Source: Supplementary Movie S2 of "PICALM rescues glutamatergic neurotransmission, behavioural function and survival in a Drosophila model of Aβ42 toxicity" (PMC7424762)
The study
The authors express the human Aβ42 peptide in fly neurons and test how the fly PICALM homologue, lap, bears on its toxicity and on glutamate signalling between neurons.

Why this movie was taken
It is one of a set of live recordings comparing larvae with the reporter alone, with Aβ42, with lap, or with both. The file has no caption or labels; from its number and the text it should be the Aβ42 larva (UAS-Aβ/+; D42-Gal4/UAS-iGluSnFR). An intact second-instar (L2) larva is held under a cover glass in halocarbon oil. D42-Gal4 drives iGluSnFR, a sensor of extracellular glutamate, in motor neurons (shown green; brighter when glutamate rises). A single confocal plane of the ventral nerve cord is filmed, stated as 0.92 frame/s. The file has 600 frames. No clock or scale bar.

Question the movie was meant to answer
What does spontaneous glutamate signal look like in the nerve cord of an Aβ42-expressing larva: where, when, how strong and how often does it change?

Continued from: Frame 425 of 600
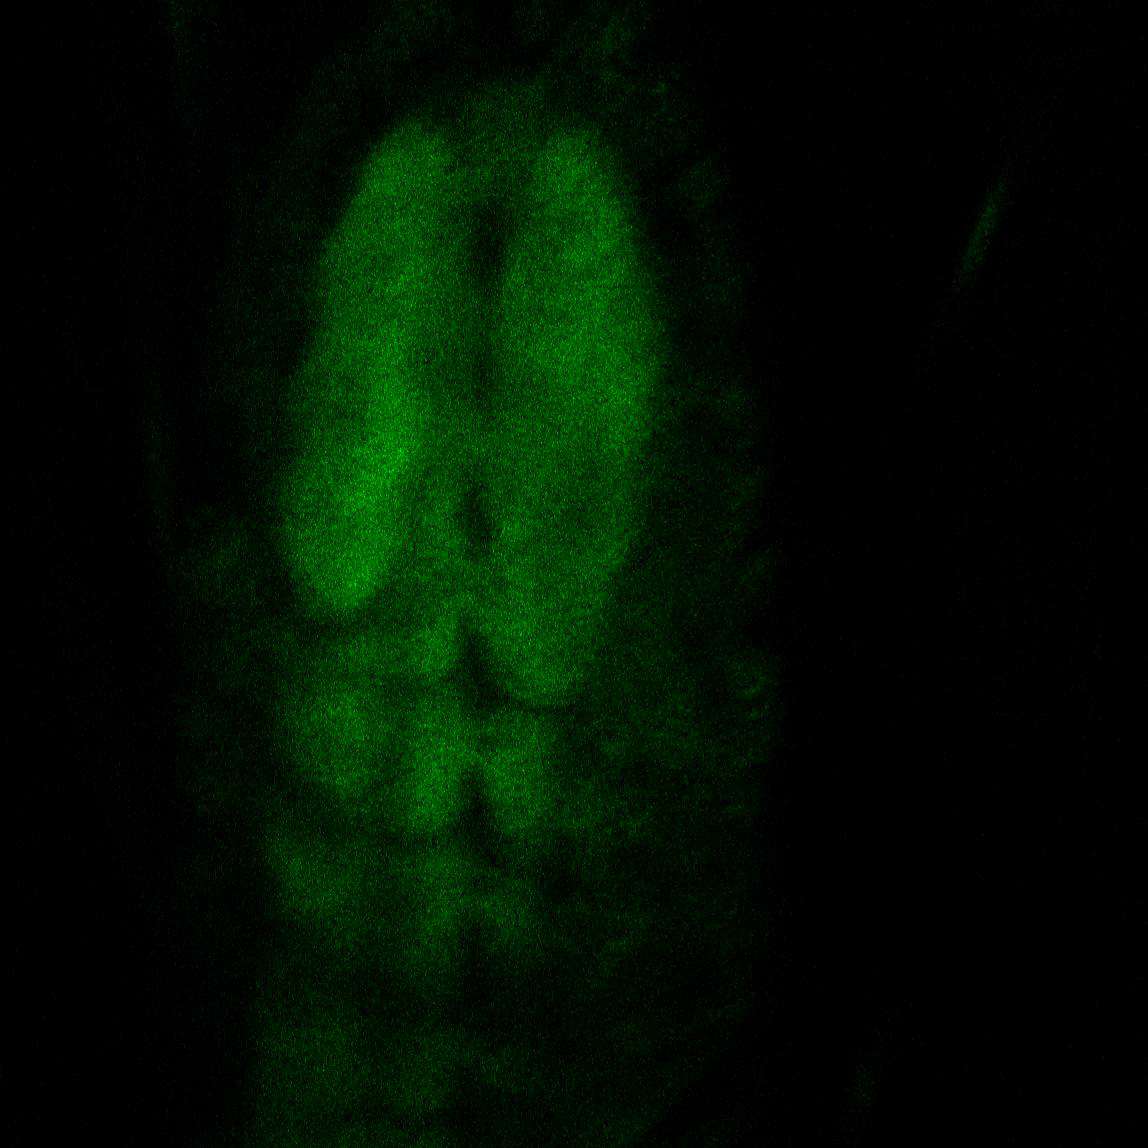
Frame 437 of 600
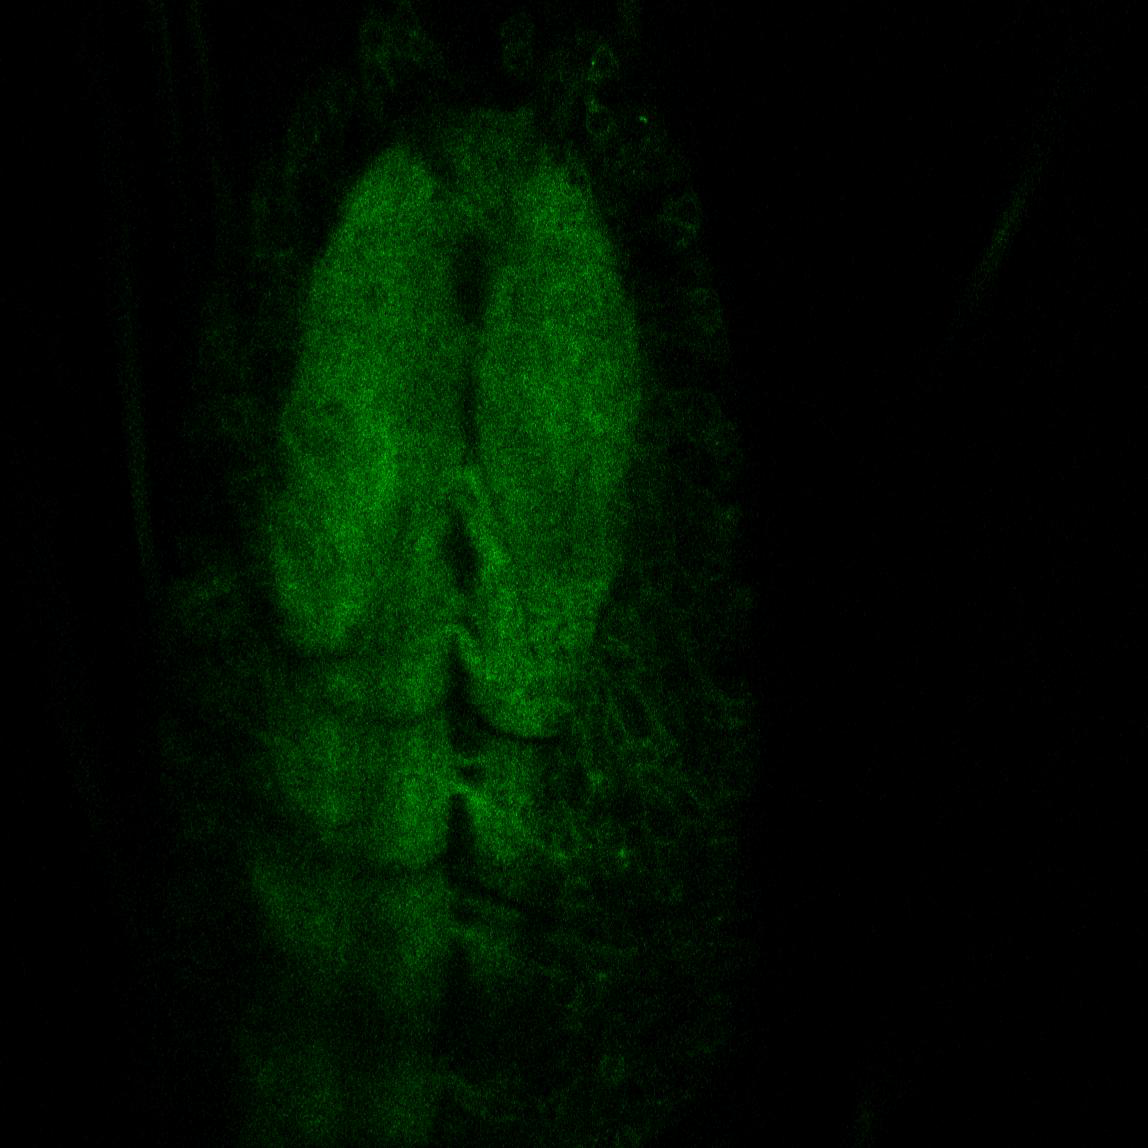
The neuropil comes down from the slow wave and settles to a diffuse glutamate level as the cord comes to rest. The commissures, midline rims and cortical mesh are sharper at 427, when the streak in one column is still bright. The streak drops most steeply between 428 and 430, just as the plane blurs and refocuses, then fades a little more through 437 while the cortex stays sharp and steady. A change of plane may therefore account for much of the fall, with some slow glutamate clearance possible in the later part. A pulse longer than the others is not established, and only control larvae could link it to Aβ42.

From 427 to 430 the neuropil nearest the rounded tip brightens on both sides, along with the lateral patch next to it, then dims abruptly by 431. This is probably a brief release from interneurons there, an aborted wave start like the one at 393 to 396, since no spread away from the tip follows. A small depth shift remains possible.

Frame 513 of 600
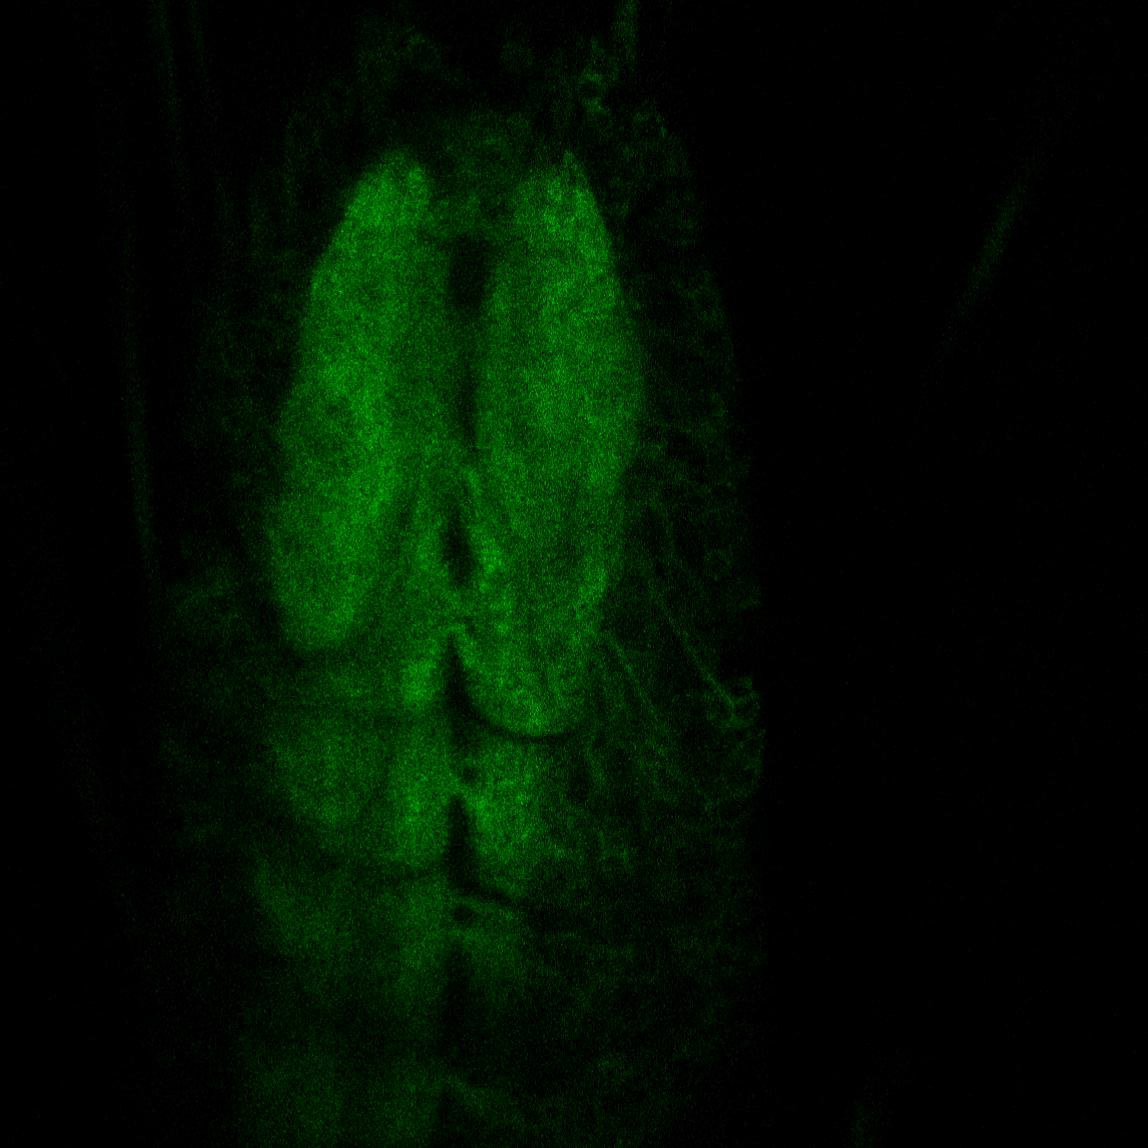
Two more glutamate waves run cleanly away from the tip, and several later starts fail. After the tip brightens at 446, one column's lateral patches light up in turn at 448, 451 and 454, and both columns' far sites follow at 456. The same order repeats at 464 to 475, with the far end of the second column brightest last, beside a dark band. Both runs take three frames or so per segment, slower than the quickest earlier waves, as if recruitment of successive interneuron groups were delayed.

From 488 to 494 the tip and first lateral patch brighten but the signal barely reaches the next segment. At 504 the tip and that patch flash for a single frame, just before the cord jumps, and at 511 to 513 the tip rises modestly on both sides. These look like failed wave starts, the last less certain because different cortical processes come into view.

The streak in the first column, faint at 437, steps up at 444, 462 and 486, each time as the cord shifts in depth at the start of a bout. Plane change probably explains part of its return. The diffuse level recovers between bouts, without build-up.

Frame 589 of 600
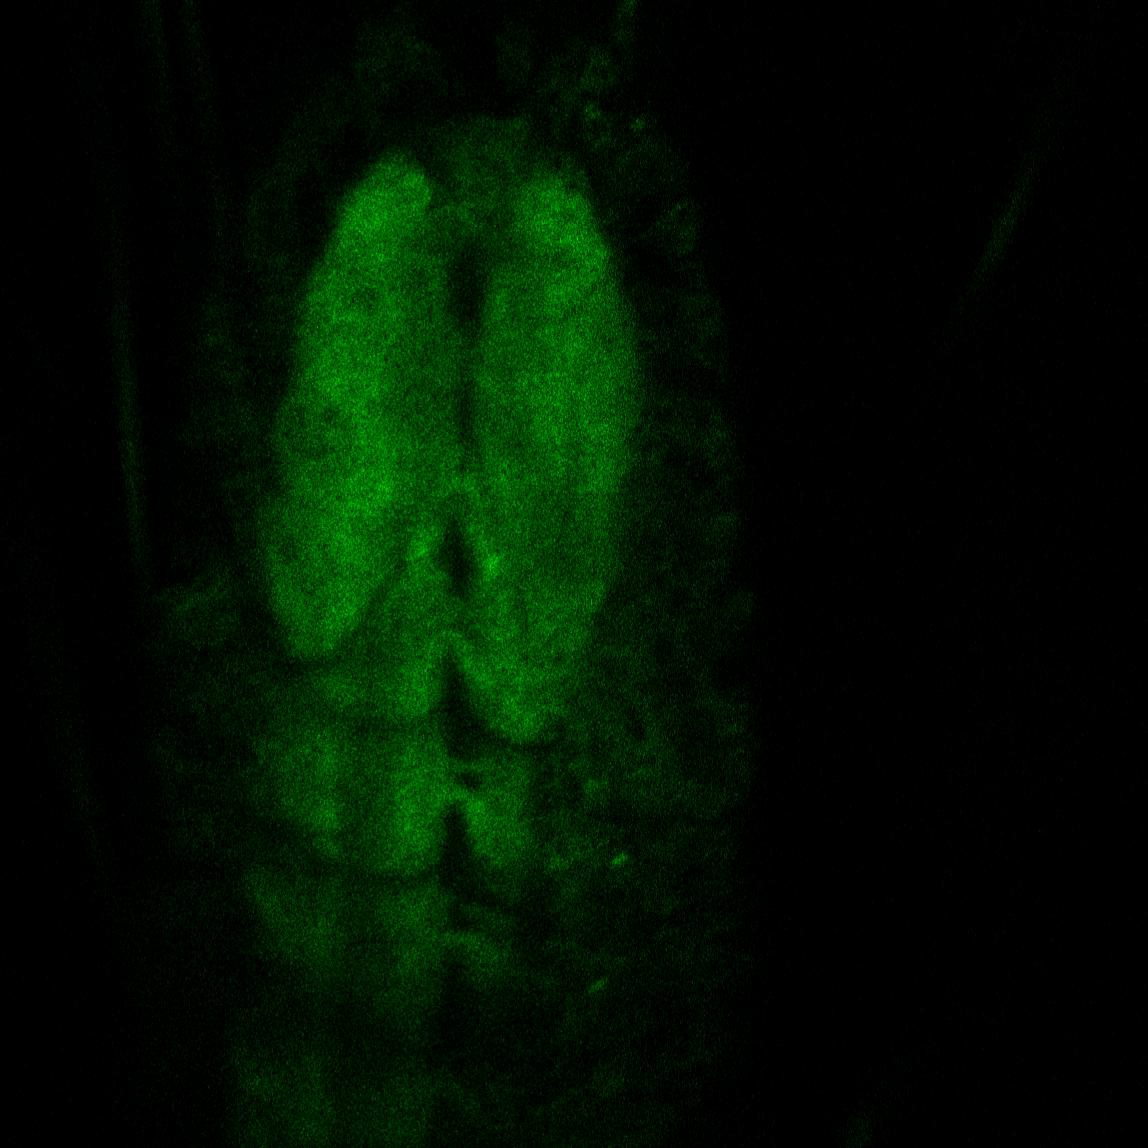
Strong glutamate waves keep sweeping away from the tip, three in this stretch. From 525 the tip brightens on both sides, then lateral patches in one column light up at 527, 528 and 530, the rim on the other side joins, and the far ends of both columns follow by 531. A second wave at 549 to 553 reaches the second patch and opposite rim and then fades. The third runs from 568 to 573, with the far end of the second column flashing last. Each is over within about ten frames and the neuropil is dim again at 538, 560 and 580, consistent with uptake. Segmental interneurons recruited in sequence explain this order.

The intervals, roughly 17 to 25 frames, resemble those of earlier bouts, so the rhythm does not visibly run down. The outer half of one column also brightens broadly as each wave starts, just when the cord blurs and shifts in depth, so part of that broad rise is probably a change of plane.

By 588 to 589 the tip is bright again on both sides and another wave may be starting. The spots beside the midline gap do not follow the waves, which fits sensor-rich membrane in focus.

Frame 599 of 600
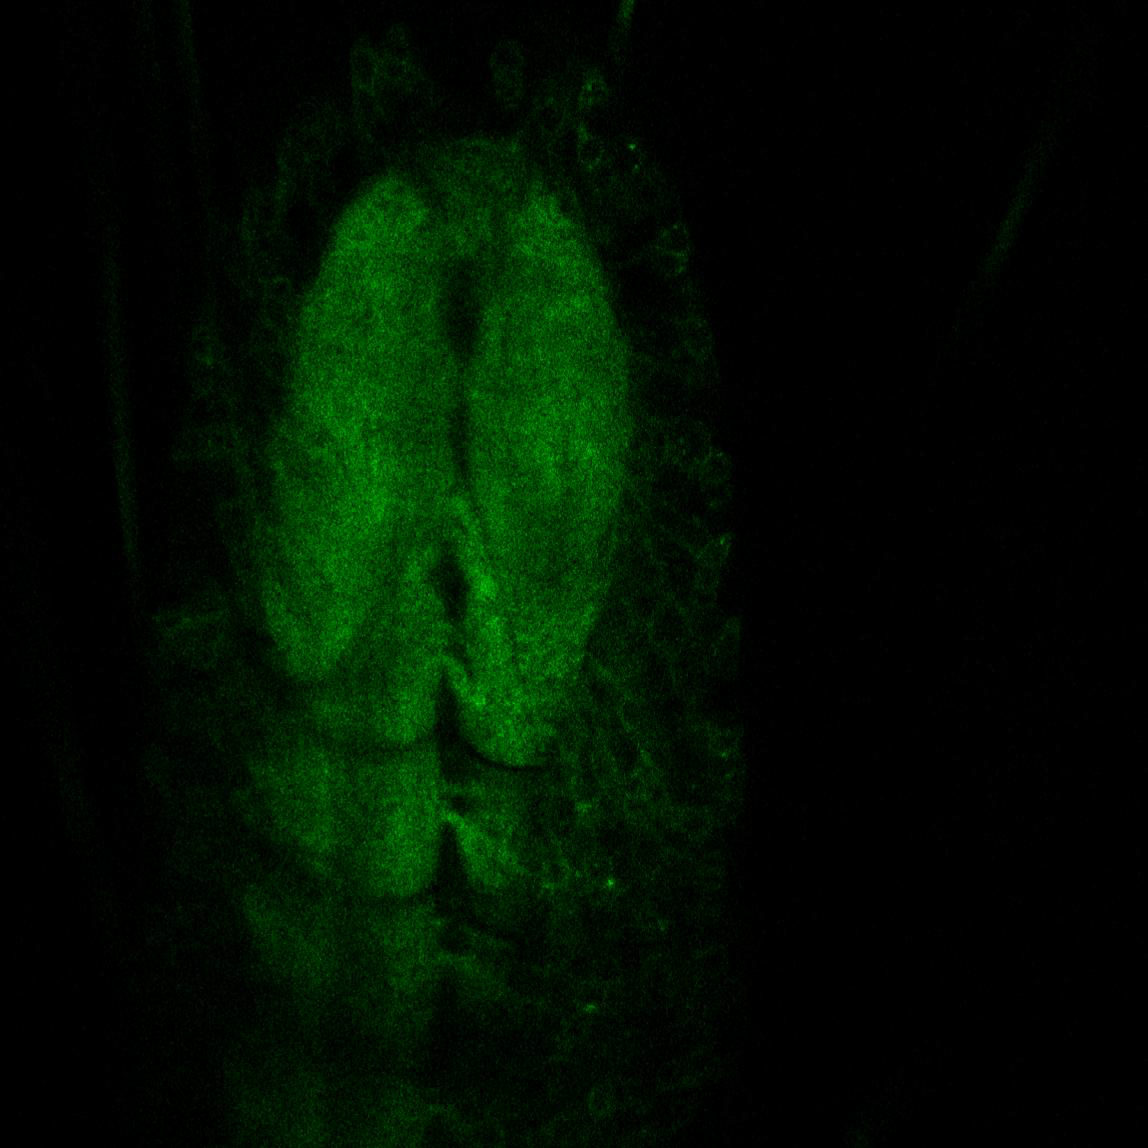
One last, short glutamate wave leaves the tip before the recording ends. The tip and nearest lateral patch are bright at 588 to 590, dip as the plane shifts at 591, and the patch then peaks at 593. The next patch lights up at 594 and the rim on the other side at 595, before all fade by 597. The third patch, which most earlier waves reached, shows no clear peak, so this wave probably dies out after about two segments. The midline gap and cortical mesh stay nearly fixed from 592 to 596, so movement explains the sequence poorly.

Segmental interneurons driving both sides in order would fit, as in the preceding waves. The strand beside the midline gap stays bright through 599 as the columns dim, supporting its reading as sensor-rich membrane.

The neuropil ends diffuse, so release remained intermittent and was cleared between bouts. Whether Aβ42 changes its size or frequency still needs control larvae.

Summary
Motor neurons extend dendrites into the paired neuropils of the nerve cord, where iGluSnFR on their surface reports glutamate released nearby, probably by segmental interneurons. Glutamate in this larva rose mostly as brief waves that lit lateral sites in successive segments on both sides. Early on, two waves ran toward the rounded tip (frames 21-29, 51-55). Waves away from it then recurred at 94-174, about every 13 to 24 frames. One strong wave toward the tip came at 218-222, and two weaker ones at 269-272 and 281-285, around a spell of repeated body movement without waves. From 339 to the end, waves ran away from the tip again, mostly every 17 to 25 frames. In all there were about fourteen away from the tip, including weak ones, and five toward it, plus several tip rises that went no farther. The neuropil returned to a similar level each time, consistent with glial uptake, without build-up.

All 600 frames are distinct, so at the stated 0.92 frame/s the file lasts about 650 s.

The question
The movie answers this well for one larva. Where: lateral neuropil, segment by segment, on both sides but unequally. When: in trains, typically one wave every 19 frames (about 21 s), with quiet stretches such as 226-268 and 286-337. How strong: lateral sites rose by roughly 35-80% over their local baseline, medial neuropil by less than 20%. How fast: waves away from the tip usually took about 1.5 frames per segment (1.6 s, if each patch is one segment), although some were slower, and those toward it about one. Frames 107-114, 218-222 and 525-531 show this best. The cord shifts slightly in depth as waves pass, so sizes are approximate.

The movie alone cannot say what Aβ42 changes. The companion recordings carry no genotype labels. The first, presumably the reporter alone, shows only about four weak tip rises and no clear wave, but its cord hardly moves. The other two also show tip rises, some of which travel away from the tip. With one larva each, activity state and genotype cannot be separated.

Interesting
1. Glutamate waves run both ways in the same larva. If the tip is posterior, these match forward and backward motor waves. The isolated nerve cord makes both, at about 1.6 and 0.7 s per segment, roughly ten times slower than crawling [PMC4637366]; the speeds here are similar. Confidence in the order is high, in the link to crawling moderate. Volumetric imaging with a red calcium sensor in interneurons, plus muscle recording, would test it.

2. Many rises begin at the tip and stop there (84, 89, 189, 393-396, 430, 492, 504), and one wave stalls midway (404-414). Release at the starting segments may often fail to recruit the next. Aβ42 could affect this, but so could restraint. Confidence that starts fail is moderate, in the cause low. Counting failed starts in many larvae per genotype would test it.

3. Lateral neuropil pulses while medial neuropil changes little (97-153). Known glutamatergic premotor cells (GVLIs), which inhibit motor neurons and lag their wave by several segments, end dorsomedially [PMC4559423], so other neurons may supply this lateral signal, or sensor density may differ. Confidence in the pattern is high, in its cause low. A co-expressed red membrane marker, or the sensor in single identified motor neurons, would test it. The same marker would show whether the streak at 402-430 and 444-490, which steps up as the plane shifts, is glutamate at all.

